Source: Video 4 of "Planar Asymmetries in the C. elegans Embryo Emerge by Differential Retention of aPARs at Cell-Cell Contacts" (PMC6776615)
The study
The authors film living early C. elegans embryos to ask how flow of the actomyosin cortex relates to where polarity proteins sit at cell-cell contacts and on the outer (apical) cell surface, around the time left-right asymmetry arises. They compare wild type with embryos in which candidate regulators are reduced or mutated.

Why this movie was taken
It shows an embryo partially depleted of the Rho GTPase CDC-42 by short RNAi feeding (about one day). Green is NMY-2::GFP, non-muscle myosin II heavy chain; magenta is mCherry::PAR-6, an anterior/apical polarity protein. Single panel, left side of the embryo, transition from 6 to 8 cells; individual cells are not labelled. Spinning disk confocal, probably projected apical planes (0.5 µm apart), 61 frames about 10 s apart. The printed clock runs from 00:00:00 to 00:10:00 (h:min:s), with zero at completion of the ABp division. Scale bar 5 µm.

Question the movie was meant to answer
How do cortical myosin and PAR-6 behave over time when CDC-42 is reduced?

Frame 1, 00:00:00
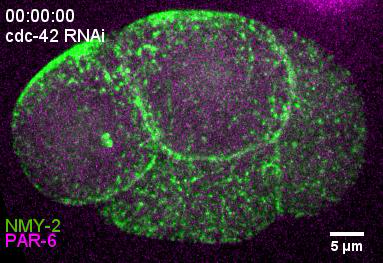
The system is the six-cell C. elegans embryo, where actomyosin beneath the plasma membrane generates tension and flow while PAR proteins distinguish outer, contact-free surfaces from cell-cell contacts. In the standard model, active CDC-42 recruits PAR-6 to the outer cortex and the RhoGAP PAC-1 keeps CDC-42 inactive at contacts, though newer work questions whether PAC-1 acts through CDC-42 [PMC13015541]. Myosin flows accompany the divisions and cell shifts that make left and right differ. Partial CDC-42 depletion tests whether PAR-6 positioning and myosin flow can be uncoupled.

By position, the anterior cell is probably ABal, the large central cell ABpl, the ventral one EMS and the posterior one P2. ABp has just finished dividing, and EMS and P2 have yet to divide. NMY-2 is already assembled in the cortex: EMS carries dense foci across its exposed surface, P2 sparser ones, and ABpl is outlined by myosin along its borders with its neighbours. The strongest NMY-2 lies along the dorsal margins of ABal and ABpl, perhaps left from the recent AB cleavages, though edge-on cortex would also look brighter. A compact NMY-2 body in ABal may be a midbody remnant. PAR-6 faintly marks ABpl's border with P2 and has no outer-surface domain. That absence is not yet a defect: a wild-type embryo filmed the same way also lacks one at this moment, although its contact lines are stronger.

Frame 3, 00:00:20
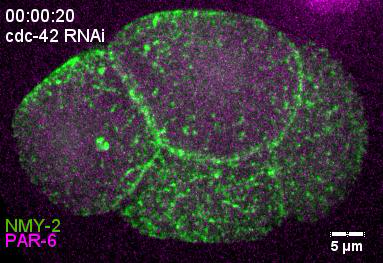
The AB daughters are probably leaving their contractile, late-division state: they lose cortical myosin while spreading against their neighbours. NMY-2 along the dorsal margins of ABal and ABpl is still strong at 10 s, then thins sharply by 20 s, most clearly on ABpl. Falling RHO-1 activity after cytokinesis would let such myosin disassemble within tens of seconds, although a small focal shift or flow out of the imaged planes could add to so abrupt a drop.

Meanwhile, the ABal–ABpl contact becomes a continuous, straighter NMY-2 line reaching the dorsal edge. ABal's rounded ventral side flattens against EMS and extends ventrally, and ABpl's rear border advances slightly over P2, as expected if softening cortices let adhesion widen contacts. EMS keeps its dense foci, so the loss is not general bleaching. The compact body in ABal persists, supporting a midbody remnant. PAR-6 remains diffuse, with no outer domain emerging as myosin reorganises.

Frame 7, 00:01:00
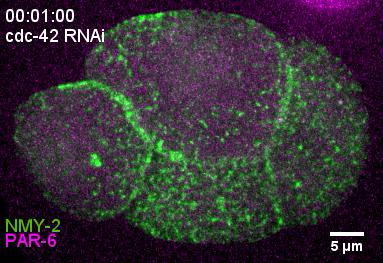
The AB daughters now shift relative to each other, so ABal is not simply softening and spreading, as I suggested earlier. Its dorsal junction with ABpl travels anteriorly and ventrally by roughly 5 µm in 40 s, opening a notch, while a rounded lobe above it bulges forward. The lobe may be ABpl itself, or ABar coming into view from the right; the faint row of foci across it could be a boundary between the two.

ABal keeps a strong NMY-2 band that shortens toward the junction and joins a brighter, continuous line along the ABal–ABpl contact. Myosin flowing toward the contact or contracting there could drive the shift, though the cells' rotation would also turn this cortex edge-on. ABpl's posterior border retreats anteriorly, exposing more of P2, and its border with EMS blurs, consistent with whole-cell movement or tilting.

EMS keeps its dense foci and PAR-6 stays diffuse, so the cells rearrange without a detectable outer PAR-6 domain.

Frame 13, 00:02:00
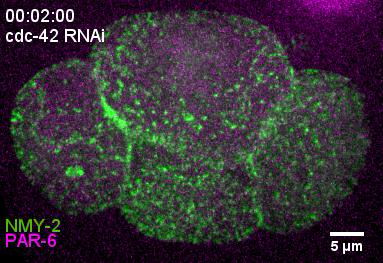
ABal and ABpl are still sliding past each other, and the myosin between them is being gathered into a smaller part of their contact. ABal first loses the NMY-2 band on its dorsal free edge, by about 1:20. The line along the ABal–ABpl contact then shortens from its dorsal end, leaving a thick streak about 6 µm long just above the junction with EMS. Contraction or flow toward that junction would do this, although disassembly dorsally or tilting of the contact could contribute.

The junctions of EMS with ABal and P2 both shift anteriorly by about 3 µm beneath ABpl. P2 rounds, opening a dorsal notch behind ABpl, and NMY-2 fades along their border while foci appear over ABpl's flank. This fits cells rotating or rounding, perhaps with new cortical assembly in ABpl.

The forward lobe now looks continuous with ABpl, making ABar less likely. New foci cross ABal, perhaps a deeper boundary, and its compact body drifts anteroventrally. PAR-6 remains diffuse.

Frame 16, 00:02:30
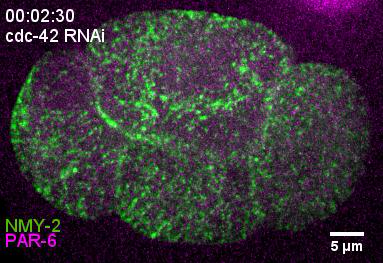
ABpl is now organising its outer cortex: NMY-2 that was scattered over its flank gathers into a curved belt within 30 s. Clusters enlarge first on the posterior side, then beside the ABal contact. By 2:30 they form a broken arc around a myosin-poor dorsal area, with another sparse strip between the arc and EMS. This speed fits local RHO-1-driven assembly, with contraction or flow drawing foci together. A change in which cortex lies within the imaged planes could contribute, and individual foci cannot be followed reliably enough to give a flow direction.

The thick ABal–ABpl streak persists to 2:20 and then thins, while foci extend along the ABpl–EMS border. ABal recruits NMY-2 to its anterior margin and its dorsal side expands, making the notch shallower. Its compact body breaks into a fainter elongated patch, so my midbody-remnant interpretation is less secure. PAR-6 forms no matching belt, so this myosin reorganisation proceeds without detectable PAR-6 enrichment.

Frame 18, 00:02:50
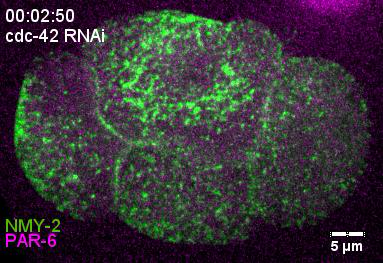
ABpl is strengthening its outer myosin belt and carrying it anteriorly. NMY-2 clusters coarsen, and the ventral arc widens. Dense myosin now also links the arc's anterior arm to the dorsal margin, enclosing the myosin-poor area more completely. A conspicuous posterior cluster and the anterior arm both shift anteriorly by roughly 2 µm in 20 s, while the ABal–ABpl–EMS junction hardly moves in that direction. This favours cortical flow or rotation of ABpl's surface over translation of the whole group, although reassembly of foci could mimic part of it.

Between 2:40 and 2:50 a dorsal notch appears with a short NMY-2 line beneath it, setting off a myosin-poorer posterior lobe. This is probably the right-hand sister ABpr coming into view, though local indentation of ABpl is possible.

EMS foci become sparser as its border with ABal sharpens, perhaps reflecting cell-cycle remodelling or tilting. ABal keeps its elongated patch, still tipped by one bright NMY-2 focus, so the object first seen as a compact body persists in looser form. PAR-6 forms no outer domain in ABpl; a faint line follows its contacts with ABal and P2.

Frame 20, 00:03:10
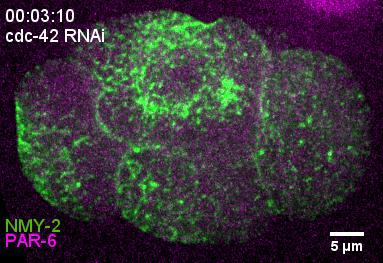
ABpl is contracting its myosin belt around the myosin-poor patch, with the typical ring radius falling from about 7 to 6 µm. By 3:00 the anterior arm has moved posteriorly by about 2 µm and merged into dense anteroventral clusters, narrowing the patch. By 3:10 foci scatter inside it, and the posterior arm condenses into one cluster that no longer advances. Opposite sides converge, so my earlier reading of a unidirectional anterior flow or surface rotation was too simple. Local contraction of an actomyosin network, with new foci assembling, probably explains this better, though 10 s sampling cannot separate the two.

The dorsal notch deepens and shifts anteriorly by about 2 µm as the lobe behind it broadens, consistent with more of ABpr coming into view. The border with P2 sharpens, perhaps by turning edge-on, and PAR-6 now stands above the surrounding noise there. A wild-type embryo shows a stronger PAR-6 line at the same contact.

EMS concentrates coarser NMY-2 foci anteriorly while its posterior surface thins, possibly cortical remodelling before division. PAR-6 still forms no outer domain matching the contracting belt.

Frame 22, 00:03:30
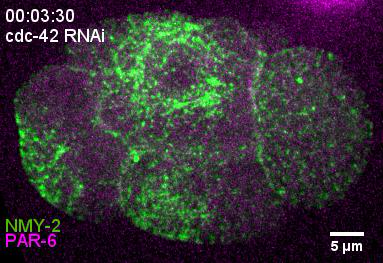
ABpl holds its contractile network as a ring instead of closing it, and the narrowing slows over these 20 s. The posterior cluster stretches into a streak along the ring's posteroventral side, about 2 µm further anterior, while the anterior arm also shifts anteriorly and its anteroventral clusters disperse. The myosin-poor patch stays open. Filaments aligning under tension could make the streak; the P2 border moves anteriorly by only about 1 µm, so cell displacement probably explains just part of the shift, with flow or turnover the rest. The dorsal notch flattens by 3:30, suggesting tension there relaxed or the cells turned.

EMS becomes strongly asymmetric: a dense field of fine foci covers its anteroventral surface while its posterior surface empties of NMY-2, which is over twofold brighter in front by 3:30. In other embryos a Wnt-dependent cortical flow makes the EMS cortex unequal as the cell divides [PMC8484649], so this is probably preparation for cleavage, although no furrow is visible. ABal confines NMY-2 to an anteroventral region, and the ABal–ABpl line fragments.

PAR-6 still shows no outer domain; it remains detectable at the ABpl–P2 contact, although overlapping edge-on membranes could add to that signal.

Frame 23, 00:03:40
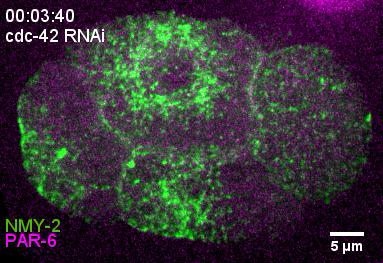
EMS is now drawing its fine cortical myosin into a coarser network. Over 10 s, NMY-2 foci grow into clusters that run obliquely from the middle of its exposed surface to its ventral edge, while the anteroventral field between them thins and the posterior surface stays nearly empty. This fits a local actomyosin contraction, with foci coalescing or growing by new assembly. The band lies beside the boundary between myosin-rich and myosin-poor cortex, as a future division plane would, but no furrow is visible and an ordinary cortical pulse remains possible.

ABpl keeps its myosin ring open but evens it out: the posteroventral streak breaks into clusters, so any filament alignment there was brief, and the dorsal rim thickens. Foci become sparse on the flank between ring and EMS. The ABal–ABpl line becomes clearer again and the EMS borders sharpen around a persistent junctional focus, probably through slight turning or tension at the contacts.

ABal condenses one elongated cluster into a compact spot. PAR-6 along the ABpl–P2 contact is at its clearest so far, with none detectably enriched at the ring or at EMS's new clusters.

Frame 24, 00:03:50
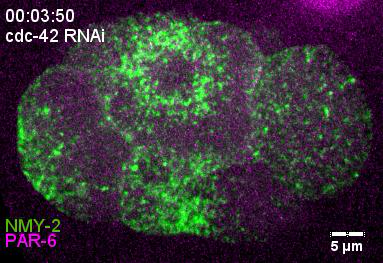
ABpl keeps its myosin ring open while redistributing NMY-2 around it: the anterior arm gathers into a compact cluster slightly further dorsal, the ventral side thins into separate foci, and the posterior cluster persists. The myosin-poor patch does not close, so contraction is probably local and balanced by turnover or by tension from the surrounding cortex.

EMS draws its oblique network toward its ventral edge, where NMY-2 now forms one dense cluster while the upper part of the band thins. Pulsed contraction or ventral flow could do this. With no furrow visible, a link to division remains a guess.

The lines at the ABal–ABpl, ABal–EMS and ABpl–P2 contacts all fade together as foci become more distinct over P2, suggesting a small shift toward the outer surface rather than coordinated junctional disassembly. PAR-6 at the ABpl–P2 contact fades in the same 10 s, so the shift probably hides it and says little about whether it is stably enriched. ABal's compact spot loosens within 10 s, as a transient cortical cluster would. PAR-6 still does not accompany the ring or the EMS cluster.

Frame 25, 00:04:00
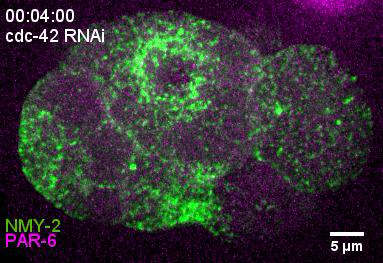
EMS now begins to indent at the ventral edge where it had gathered myosin. The margin beneath the dense NMY-2 cluster was nearly smooth and is now concave, drawn inward by about 1.5 µm in 10 s. The cluster broadens along this hollow, and a second concentration lies near the ABpl border, so a patchy band spans the cell's exposed surface between a myosin-rich anterior part and a myosin-poor posterior part. This favours early cytokinesis into anterior MS and posterior E over the ordinary cortical pulse I considered earlier; RHO-1-driven contraction at the equator would bend the edge this way. A strong pulse remains possible until the indentation deepens.

ABpl narrows and sharpens its ring: the anterior arm becomes a more continuous curve, and short NMY-2 streaks lie posteroventrally, but the centre stays open. P2 has fewer, more prominent foci. PAR-6 is not detectably enriched at the indentation or ring, so both contractile structures form without an evident PAR-6 domain.

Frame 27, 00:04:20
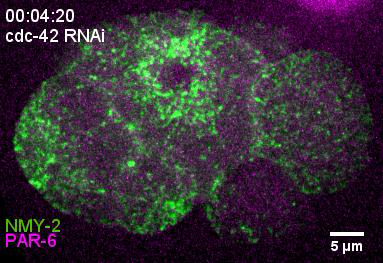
EMS is now dividing: the ventral indentation deepens into a cleft, so I can set aside the cortical-pulse alternative I left open. The furrow tip moves inward by roughly 3 µm in 20 s and shifts posteriorly. At 4:10 NMY-2 caps the hollow and branches up to the ABpl border; by 4:20 this band has split. A dense cluster stays on the anterior daughter, presumably MS, while a thin strip lines the facing edge of the myosin-poor posterior daughter, presumably E. In other embryos MS likewise keeps more myosin than E, under Wnt control [PMC8484649]. The equatorial band probably folded inward with the ingressing membrane, beyond the imaged planes, though some myosin may have disassembled. Cytokinesis is not visibly complete.

ABpl's ring tightens to a radius of about 3.7 µm while its myosin stays dense, so contraction there continues. P2's prominent foci give way to finer ones by 4:20. PAR-6 does not mark the furrow, but by 4:20 it is weakly enriched, by about a quarter over the flank, on ABpl's surface just inside and over the dorsal and anterior ring. This is the first sign of an outer PAR-6 domain, much fainter than in a wild-type embryo at the same time.

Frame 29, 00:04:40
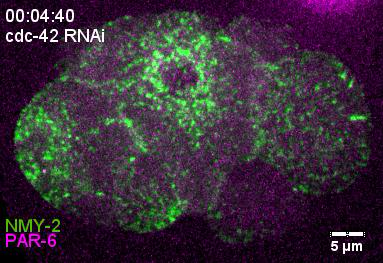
ABpl keeps its actomyosin network as an open ring, which becomes rounder and sharper around the myosin-poor centre. At 4:20 the ring is dominated by a dense dorsal cluster. By 4:40 that cluster has dispersed and NMY-2 is spread more evenly, probably by turnover and balanced tension. PAR-6 strengthens around the centre, most on the dorsal and anterior sides, so a weak outer PAR-6 domain is forming within the contracted ring. NMY-2 strands also extend anteriorly from the ring, one meeting the ABal–ABpl line, which sharpens along with the junction between ABal, ABpl and MS. Slight turning of the contacts or rising tension could explain this.

The MS–E cleft becomes shallower and broader after 4:20 as NMY-2 on its facing edges thins, and pale cytoplasm fills it from the ABpl side. In other embryos ABpl sends a lamellipodium into this groove [PMC8484649], so the same extension probably starts here; furrow regression is less likely, but completion still cannot be judged.

ABal coarsens its anterior foci into clusters, perhaps starting a contraction of its own. P2 gains short NMY-2 streaks posteriorly, seen only at 4:40.

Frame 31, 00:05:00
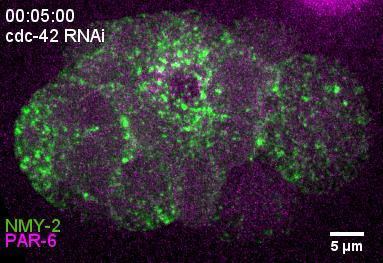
ABpl is loosening its myosin network while keeping the ring open. The myosin-poor centre moves ventrally by about 1.5 µm, and NMY-2 thickens posteroventrally at 4:50. By 5:00 that mesh has broken into separate round foci and the dorsal side is sparser. Flow or turning of the surface could carry the ring ventrally, while falling RHO-1 activity would let the mesh disassemble. However, foci also become more discrete in ABal and P2, so a shared focal shift may contribute.

PAR-6 is now clearly enriched around ABpl's centre, 30–40% above the flank dorsally and anteriorly and nearly as much posteriorly, but not ventrally. It overlaps the ring's inner side and spares the middle. Having built up over successive frames, it looks like a weak outer domain rather than noise. In a wild-type embryo the domain fills the middle and exceeds twice the flank.

ABal restricts its foci to a narrower anterior zone, and the ABal–ABpl line fades as NMY-2 beads near the MS junction. P2's short streaks vanish. A myosin-poor strip with faint borders and continuous with ABpl fills the MS–E cleft, so ABpl has probably extended a lamellipodium between the daughters.

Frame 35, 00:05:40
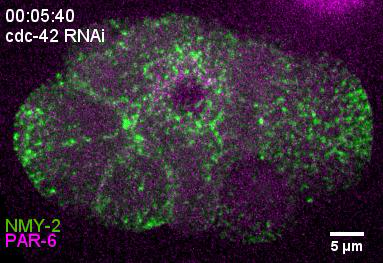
P2 is now polarising its cortical myosin. NMY-2 foci are coarse and scattered until about 5:20, then by 5:40 they are dense at the posterior pole while the side facing ABpl stays sparser. Posterior assembly, or flow away from the ABpl/E contacts, could do this. In other work P2 divides with reversed polarity, so this may prepare for the C/P3 division, but no furrow is visible. The notch between P2 and the dorsal lobe also fills, so tilting may contribute.

ABpl disperses its collar into sparser foci, the ring widening from about 3.7 to 5 µm in radius, and a strand reaches toward E. PAR-6 stays enriched around the centre throughout these 40 s, strongest dorsally and still up to about 40% above the flank, even as myosin thins. The weak domain therefore persists without tight overlap with NMY-2, perhaps through residual CDC-42 or another PAR-6 recruiter.

The ABal–ABpl contact becomes continuous by 5:30, then NMY-2 gathers into clusters near MS, probably as local contraction. ABal also carries a thin line of NMY-2 foci across its exposed surface, from its anterior patch to this contact.

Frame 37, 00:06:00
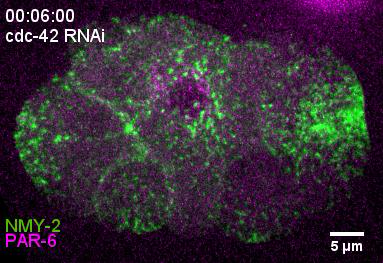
P2 now concentrates its actomyosin into a contractile zone, going beyond the simple posterior-pole enrichment I described. NMY-2 foci brighten and coalesce in the middle of the exposed surface and along the posterior margin by 5:50. By 6:00 they form a dense patchy band joining the two, while the side facing ABpl and E stays sparse. The rounded posterior margin flattens and pulls in by about 1 µm, and short streaks lie beside the band. RHO-1-driven assembly with filaments aligning under tension would do this, probably as early C/P3 cytokinesis, though no cleft is visible and a strong cortical pulse remains possible. P2's band shows no matching PAR-6.

ABpl keeps its ring open, but NMY-2 becomes sparse anteriorly and the strand toward E breaks up. PAR-6 persists as an incomplete cap around the centre, dorsal, anterior and posterior, largely between the NMY-2 foci, so residual recruitment to the outer cortex is the best reading.

ABal's brightest cluster moves anteriorly along its line of foci, as cortical flow toward its anterior patch would carry it. MS disperses its ventral cluster and appears rounder, consistent with relaxation after cleavage.

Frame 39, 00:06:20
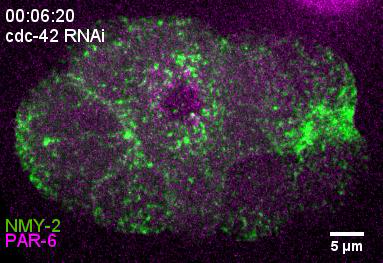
P2 has begun to cleave, so early C/P3 cytokinesis is now a better reading than the strong cortical pulse I left open. The flattened posterior margin turns slightly concave beside the densest NMY-2 at 6:10 and becomes a clear notch by 6:20, roughly 2 µm inward. The broad myosin field condenses into a narrower band running from the notch anteroventrally toward E, while the cortex dorsal to it loses foci. RHO-1-driven contraction, with flow toward the equator and dorsal disassembly, probably explains both. The band would separate C dorsally from P3 ventrally, but division is far from complete. PAR-6 shows no enrichment there.

ABpl's ring thins posteriorly and gathers into dorsal and ventral clusters. The weak PAR-6 cap is unchanged around the myosin-poor centre, still about a quarter to a third above the flank except ventrally, and one spot at the posteroventral rim overlaps NMY-2, so the two are not strictly separate.

ABal's foci crowd against its anterior margin as its compact spot moves about 2 µm anteriorly, while the margin stays put, suggesting cortical flow or surface rotation.

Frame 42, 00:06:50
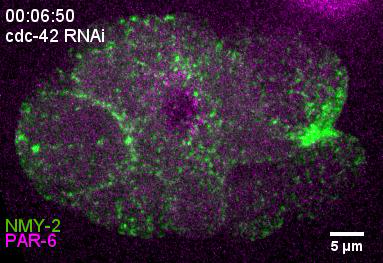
P2 is drawing its contractile band tight and cutting further into itself, as expected of C/P3 cytokinesis. The notch deepens by about 3 µm in 30 s, while NMY-2 condenses from patches, through a continuous wedge at 6:40, into a compact bar at the furrow. Ring constriction and flow toward the equator probably combine here. Remaining myosin is lopsided: the presumptive C side carries foci along its rounding posterior margin, whereas the P3 side stays sparse. Asymmetric flow or stronger RHO-1 activity on the C side could explain this. Division is not visibly complete, and PAR-6 does not mark the furrow.

ABpl's dorsal and ventral clusters disperse, so its network is probably relaxing. Its PAR-6 cap weakens at the same time, chiefly on the anterior and posterior sides, leaving most signal dorsal to the centre, as if the weak outer domain were starting to dissolve or the imaged planes had moved deeper.

ABal's anterior foci thin as its compact spot moves another 1.5–2 µm anteriorly. Its borders with ABpl and MS sharpen together by 6:40, suggesting cell turning or a slightly deeper view more than new junctional assembly.

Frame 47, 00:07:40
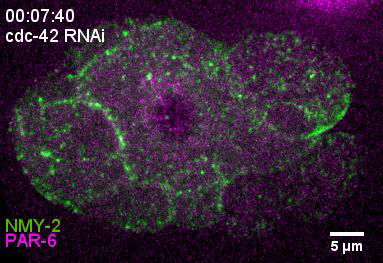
P2's furrow now separates the presumptive daughters C and P3, as expected late in cytokinesis. The compact NMY-2 bar persists to 7:00, then by 7:10 splits into two facing strips. C's strip thins and extends along its posterior margin; P3's weaker strip largely fades by 7:40. The ring has probably closed and disassembled, leaving myosin unevenly divided, though complete separation is not visible. PAR-6 marks neither strip.

ABpl's collar disperses, yet a sharp round centre about 6 µm across remains, its NMY-2 as low as outside the embryo. Such a void within pale cytoplasm is most likely the nucleus, whereas the wider clearing seen earlier, which still held some signal, was probably cortical. PAR-6 falls to about 20% above the flank and survives mainly dorsal and anterior to this disc, where residual cap and perinuclear signal cannot be told apart.

MS rounds and gains clearer borders by 7:30, and the strip between MS and E is continuous with ABpl, as expected for its lamellipodium. The ABal–ABpl line strengthens, perhaps through edge-on turning or junctional assembly. ABal's compact spot stops advancing anteriorly, so that flow was not sustained.

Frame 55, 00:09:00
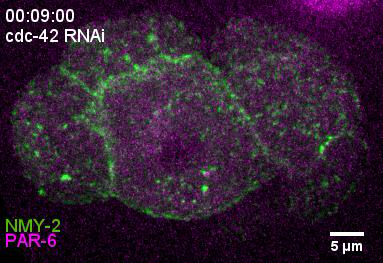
ABpl now advances ventrally over the EMS daughters, while the left-side cells turn together. By 8:00 its ventral edge bulges between MS and E where its lamellipodium lay; by 8:20 both have left view and ABpl's smooth outer edge bounds the ventral side. A cell with dense NMY-2 foci, probably ABpr, emerges dorsally. ABpl's centre moves ventrally by about 4 µm, ABal's compact spot by about 3.5 µm and the C–P3 strip by about 2.5 µm. This common movement suggests rolling about the long axis, with ABpl's own migration added. A wild-type embryo makes the same movement, and ABpl's long migration belongs to normal left-right patterning [PMC8484649], so CDC-42 depletion has not blocked it here.

The turn exposes two nearby junctions beside ABal, with a wedge of probably ABar between them. ABpl's borders with the dorsal cell and C become continuous NMY-2 lines, probably partly edge-on. The C–P3 strip shrinks to a short arc, consistent with late-cytokinesis disassembly.

ABpl's nucleus stays dark in both proteins. PAR-6 contracts to a patch on its dorsal-anterior side, perhaps a perinuclear pool or the last of the cap, and fades by 9:00 as NMY-2 foci appear ventrally, one beside a PAR-6 spot, through new cortical assembly or a shallower view.

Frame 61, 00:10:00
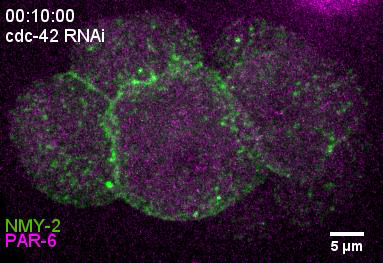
ABal now moves its cortex or turns as a cell relative to ABpl: its compact NMY-2 spot travels about 6.5 µm posteriorly in 60 s, slowing as it reaches an ABal–ABpl contact that barely moves. After its earlier anterior and ventral movements, this suggests a partial circuit around ABal, by cortical flow or cell rotation; common rolling of the embryo cannot explain it alone.

The two junctions beside ABal merge by 9:30 into one three-way junction, and NMY-2 lines the ABal–ABpl contact continuously, through contact remodelling or turning. The wedge disappears, so calling it ABar is less secure; the dorsal cell could be ABar or ABpr. A short NMY-2 line rising into the dorsal territory from ABpl's border could be the boundary between the two.

ABpl becomes rounder as foci reach its ventral margin, and its nucleus and the adjacent PAR-6 blur. Nuclear breakdown before mitosis is possible, but so is a shallower view. C–P3 myosin dwindles to a few foci. PAR-6 ends diffuse: after partial CDC-42 depletion, myosin remodelling and two cleavages proceed while PAR-6 builds only a weak, incomplete and temporary outer domain on ABpl, perhaps supported by residual CDC-42.

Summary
In the early embryo, RHO-1-driven cortical actomyosin powers cleavage and surface flow, while CDC-42 normally helps recruit PAR-6 to contact-free cortex. Here, with cell identities inferred from position, the AB daughters lose dorsal NMY-2 within 20 s and slide past each other until about 2:00. ABpl then assembles coarse NMY-2 clusters into a belt (2:30–2:50) that contracts into a ring, its radius falling from about 8 to 3.5 µm by 4:40. The ring widens and thins from about 5:00 and disperses by 7:40. EMS empties its posterior cortex of NMY-2 by 3:20, indents at 4:00 and cleaves into presumptive MS and E by 4:20; ABpl then extends between them, probably as a lamellipodium. P2 gathers a band by 6:00, notches at 6:20 and appears divided into C and P3 by 7:40, although complete separation was not visible. From about 7:40 ABpl advances ventrally over MS and E as the left-side cells turn. PAR-6 marks the ABpl–P2 contact faintly, most clearly at 3:00–3:40. From 4:20 to about 6:20 it also forms a weak, incomplete cap around ABpl's centre, up to about 40% above the flank, then shrinks to a patch beside the nucleus that fades by 9:00.

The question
With CDC-42 reduced, NMY-2 still forms a contractile ring on ABpl, cleavage furrows and junctional lines, and ABpl still migrates ventrally, as in the wild-type movie (Video S1). PAR-6 responds more: wild-type ABpl fills its ring with a dense cap at more than twice the flank, visible by about 2:20–2:50, and ABal also gains an anterior PAR-6 patch. Here ABpl's cap is later, much weaker and hollow, ABal's patch is not detectable, and the contact lines are fainter. Thus myosin assembly and cleavage do not need a strong outer PAR-6 domain, whereas full PAR-6 accumulation probably needs normal CDC-42. In the corresponding PAR-3 movie (Video S9), the cdc-42 RNAi embryo still forms a PAR-3 cap on ABpl, so some outer polarity remains and could hold residual PAR-6. These are single embryos, the knockdown is partial, and display scaling may differ, so flow speed and the exact loss of PAR-6 remain unmeasured.

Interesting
1. ABpl's ring surrounds a weak PAR-6 cap, as the wild-type ring surrounds a strong one. PAR-6 becomes detectable only when the ring has nearly finished contracting, so flow might concentrate it, or polarity might keep myosin out of the centre. Confidence in a cortical ring is moderate to high at 2:50–5:00; the sharp dark disc from about 7:00 is more probably the nucleus. Membrane and nuclear markers in full z-stacks, then acute myosin inhibition during contraction, would test this.

2. ABal's compact NMY-2 spot moves anteriorly along a line of foci (6:00–6:50), then about 6.5 µm posteriorly (9:00–10:00). It could report cortical rotation or whole-cell turning. The displacement is fairly secure if it is one spot; the cause is uncertain. Faster 3D imaging with a histone marker and photoconverted cortex would separate these.

3. P2 notches a little over 2 min after EMS here, but about 4 min after it in the wild-type movie. Reduced CDC-42 might weaken the polarity that staggers these divisions, although embryos vary. Confidence is low with one embryo each; timing both divisions in many depleted and control embryos would test it. The myosin bias toward MS over E, by contrast, also occurs in wild type, where Wnt signalling sets it [PMC8484649].

